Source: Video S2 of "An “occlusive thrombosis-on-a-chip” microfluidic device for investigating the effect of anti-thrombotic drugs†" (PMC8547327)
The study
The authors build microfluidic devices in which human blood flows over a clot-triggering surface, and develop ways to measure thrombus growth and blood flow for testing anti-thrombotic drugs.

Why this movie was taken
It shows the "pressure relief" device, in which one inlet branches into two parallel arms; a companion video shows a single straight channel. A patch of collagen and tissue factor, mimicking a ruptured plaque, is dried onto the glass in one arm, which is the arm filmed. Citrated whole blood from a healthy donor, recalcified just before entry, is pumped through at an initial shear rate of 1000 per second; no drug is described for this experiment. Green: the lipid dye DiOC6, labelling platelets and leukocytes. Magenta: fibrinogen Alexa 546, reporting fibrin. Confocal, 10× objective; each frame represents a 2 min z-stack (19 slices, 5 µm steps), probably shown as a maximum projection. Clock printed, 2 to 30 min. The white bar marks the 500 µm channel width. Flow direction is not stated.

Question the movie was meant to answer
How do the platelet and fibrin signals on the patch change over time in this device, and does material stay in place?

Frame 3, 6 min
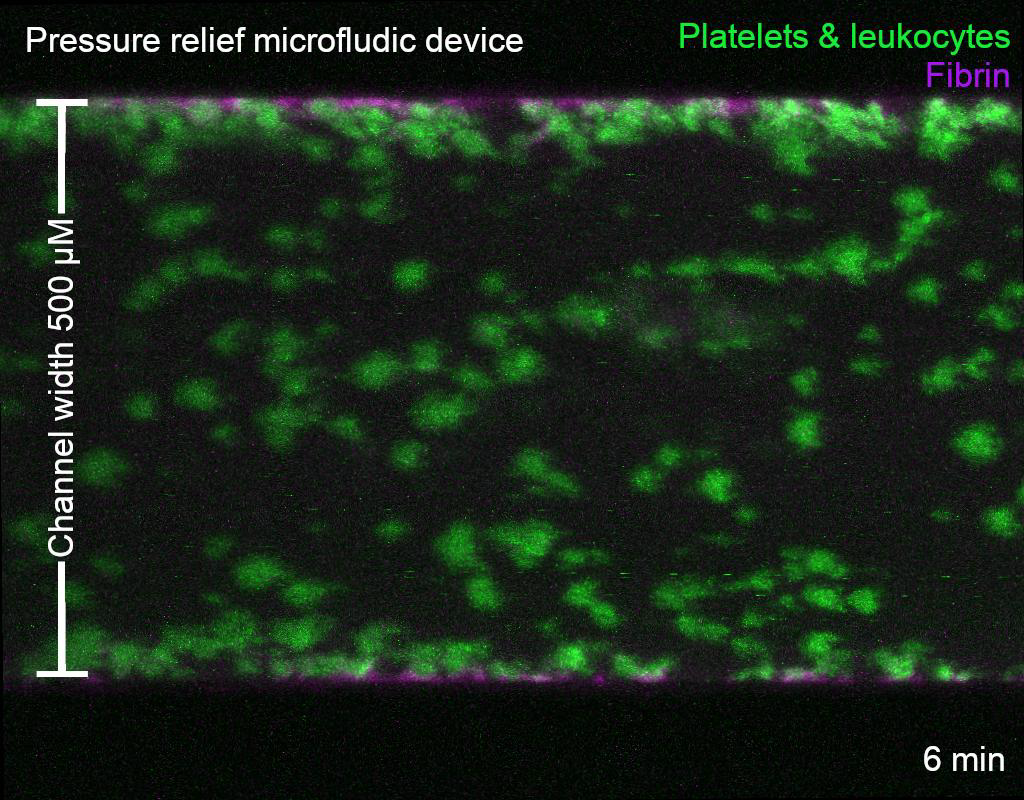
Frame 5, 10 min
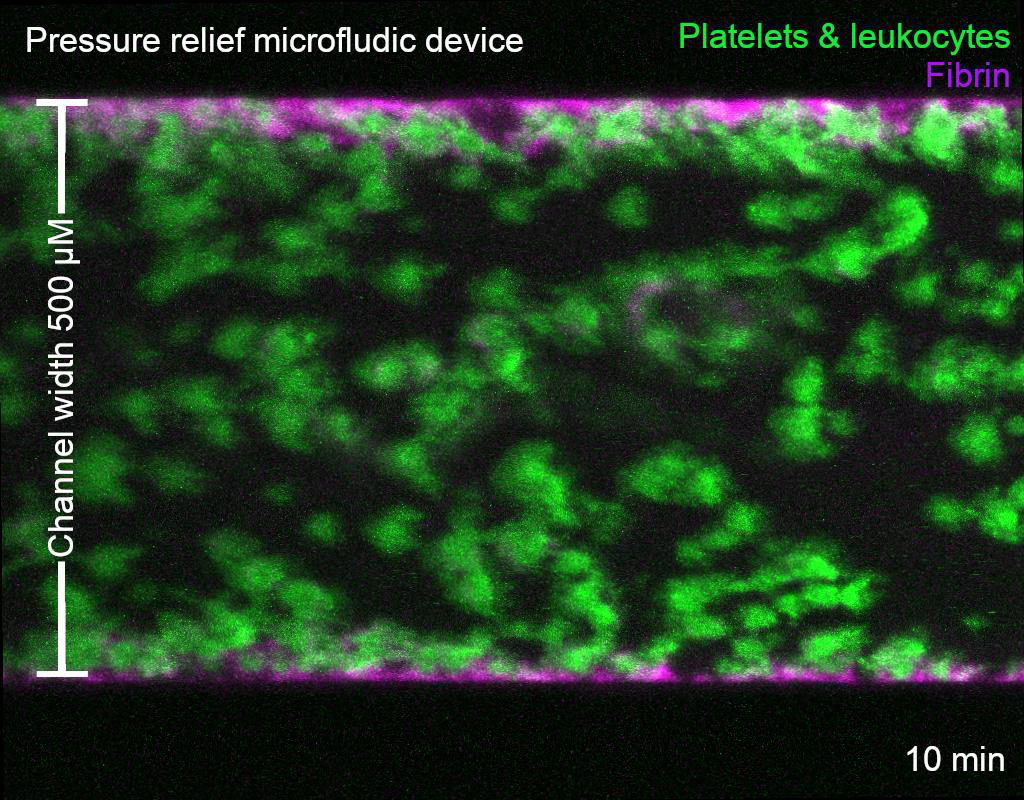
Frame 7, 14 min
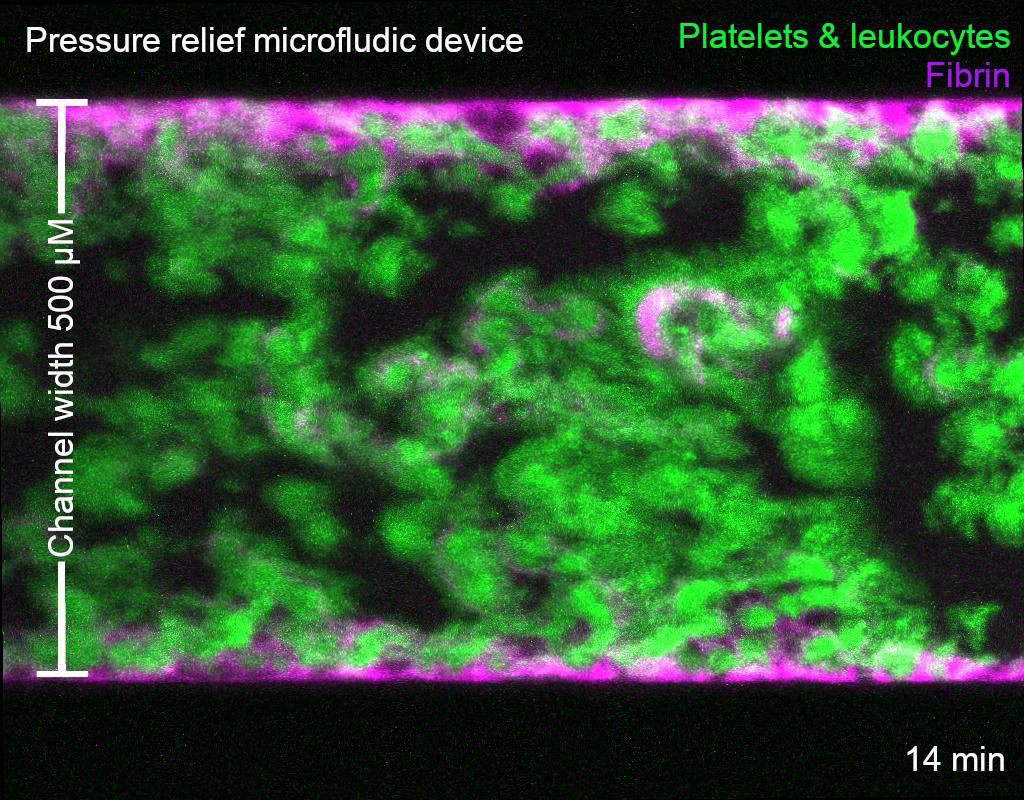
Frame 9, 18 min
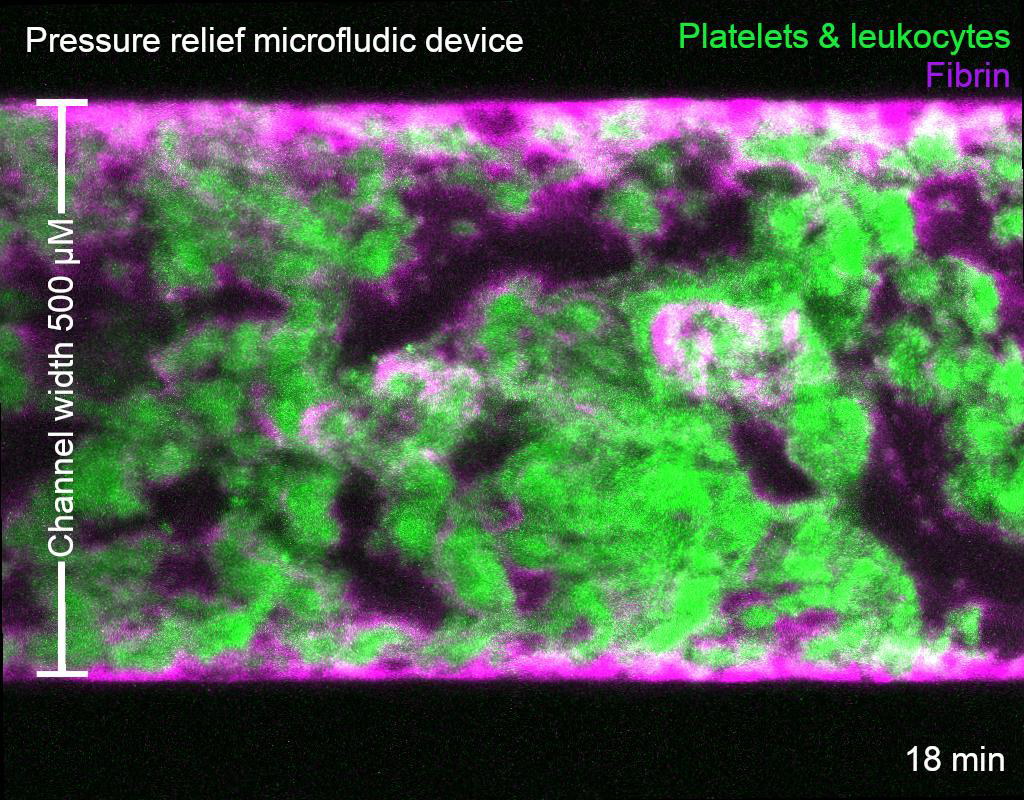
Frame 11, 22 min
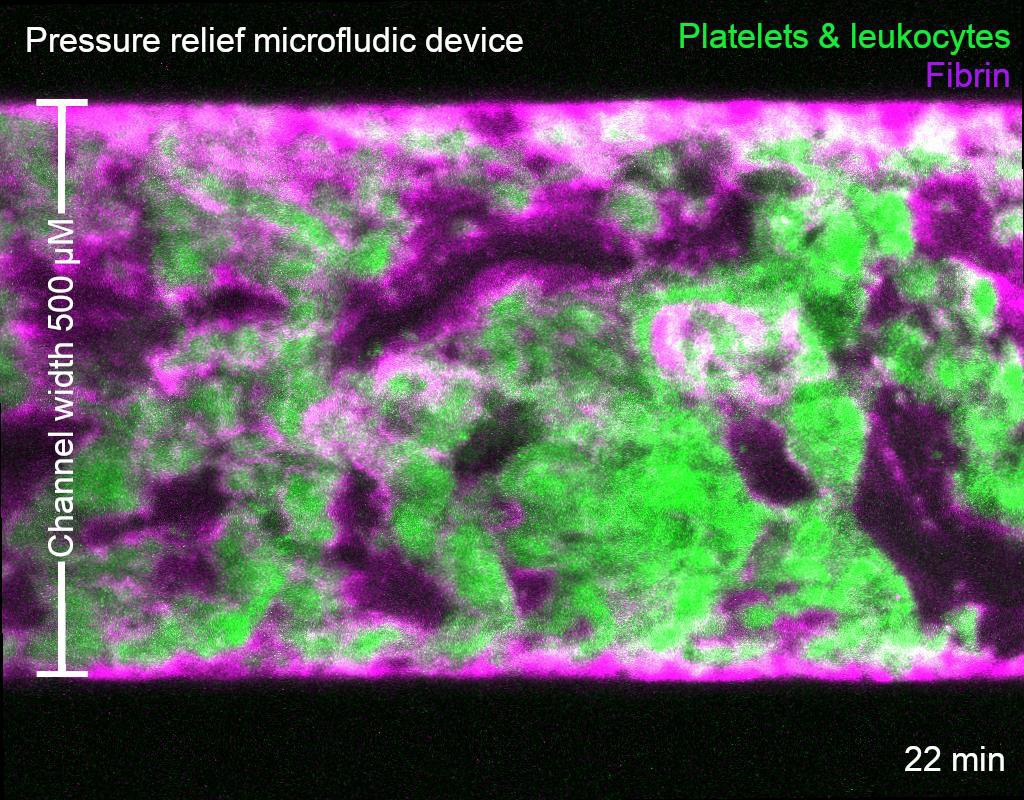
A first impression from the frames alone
The fibrin ring follows a hazy oval template that is present before fibrin appears. Seen: a diffuse oval of DiOC6 signal is present by 4 min, blurrier than the aggregates around it. Fibrin then appears at one end as an arc, becomes a crescent by 12–14 min and a mesh-like ring from 16–18 min. It is the strongest fibrin focus away from the walls. Inference: something fixed the site early. Candidates are a raised or loose fold of collagen/tissue factor, a local tissue factor hotspot, a recirculation zone, a small bubble, or a deposit on the roof. The start at one end suggests a front-to-back difference in transport or thrombin. The later shift with its neighbours argues against a wholly fixed object.

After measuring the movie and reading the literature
Fibrin ring grows from an early hazy patch
In one spot (1 in 1 of 2 movies), a faint diffuse patch seen within 2 to 4 minutes carried slightly more fibrin label than expected and later became the brightest mid-channel fibrin ring, which shifted about 30 micrometres; why it formed there could not be tested.

What this movie cannot show comes first: there are no z-slices, coating image or transmitted light, so height and cause are untested. The finding is one object in 1 of 2 movies.

Many aggregates in this channel acquire fibrin rims. One oval, about 130 by 65 um, differs in its early history. At 2 min it already carries a weak, broad DiOC6 signal, and at 2-8 min 0 of 138-834 brightness-matched windows are as diffuse. The first reader's haze is real. It is broad and dim, but not measurably blurrier than other material.

The claimed order, haze before fibrin, holds at most at 2 min. At 4-8 min the oval has more red than its green predicts, beyond all 1,617 overlapping comparison windows. The excess at 4 min is small, and a ringless pair has a similar red/green ratio then (0.28 against 0.30); separation from the five comparison objects is clear at 6-8 min. Red takes a rim shape at 8-10 min, brightest at the left end, which Fig. 1c marks as upstream. Green is itself rim-like by 6 min, so a loose template is possible, though haze and fibrin overlap less with time.

The ring does not simply shift with its neighbours. Between 10 and 16 min it moves about 32 um downstream and sideways, while three other fibrin features move at most 5 px. A platelet pair below moves about 9 px downstream and 8 px the other way sideways, and the match falls to 0.80, so reshaping and clot contraction may contribute. Everything is still by 18 min, compatible with the paper's occlusion times.

My leading inference, at about 35%, is a raised or loose deposit, perhaps a lifted piece of the dried collagen/tissue factor spot. A tissue factor hotspot under a loose aggregate is nearly as likely; a lodged microclot or roof material remain possible. A bubble is unlikely because the centre fills.

The companion movie shows fibrin outlining aggregates but no such oval by eye. The paper prints the ring in Fig. 1c without comment in the text read, and its contrast hides the haze. The nearest paper opened, using a similar device, reports fibrin surrounding aggregates, and a simulation predicts edge-first gelation, upstream-biased in dense plugs. What remains new is a single early, red-rich, later shifting site, probably a local irregularity. Interest is low to modest.

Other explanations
1. Ordinary loose aggregate over a local tissue factor hotspot on the glass, then pulled by clot growth or contraction, about 30%. For: fibrin rims on several other aggregates; ring and pair approach in y. Against: the shift is several times that of other fibrin features; red/green at 6-8 min is about three to four times theirs.
2. Preformed microclot from the recalcified feed lodged there, about 20%. For: red-rich early; blood was recalcified 2 min before the chip. Against: haze already faint at 2 min and growing in place.
3. Deposit on or near the PDMS roof seen through blood, about 10%. For: dim and diffuse; artificial blur reproduced the metric in 1 of 3 test clusters (0.26-0.50; the others 0.06-0.19). Against: the stack spans the full height; it moved.
4. Bubble or recirculation alone, under 5%. For: dark centre at 10-12 min. Against: the centre later fills with platelets and fibrin.
5. Codec or bleed-through, under 3% for the ring, somewhat higher for the 4 min excess alone. Against: brighter green elsewhere gives less red. For: the ringless pair at 0.28 at 4 min.

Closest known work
Nearest: PMC13453558 (opened, passages), which cites this device and uses similar 500x70 um parallel channels. Same: fibrin surrounds platelet aggregates, starting after about 6 min. Left as new: one early, diffuse, red-rich site that later shifts; not in the passages read.
PMC13082137 (opened, passages; simulation): dense plugs gel first at the outer edge with products biased upstream, loose plugs near the wall with products biased downstream. Same: edge and upstream bias. Different: our haze looks sparse, yet its arc is upstream.
PMC6748893 (opened, passages): fibrin-rich core and platelet shell on collagen/TF. Different: no single local site.
PMC2861630 (opened, passages): fibrin(ogen) throughout thrombi at 200/s, FXa localised. Different: no ring.
PMC8745329, PMC7368055, PMC8071050: search openings only, not opened.

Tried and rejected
Optical blur as the defining trait: not shown by fine/coarse ratio. Connected-component sharpness: failed because the oval merged with neighbours. Blur control: worked in only 1 of 3 clusters. Early green as a predictor special to the oval: rejected, rho 0.34-0.62 outside it. Early red excess as a general predictor of late red: weak, rho 0.14-0.22 outside the oval. Whole-field drift: rejected, other fibrin features stay within 5 px. Ring uniqueness: rejected, other aggregates gain rims. Scripts that failed: a check stopped with an error, a check printed nothing; tests rerun in a check. Not run: a field-wide null for displacement, and red/green ratios for all aggregates.

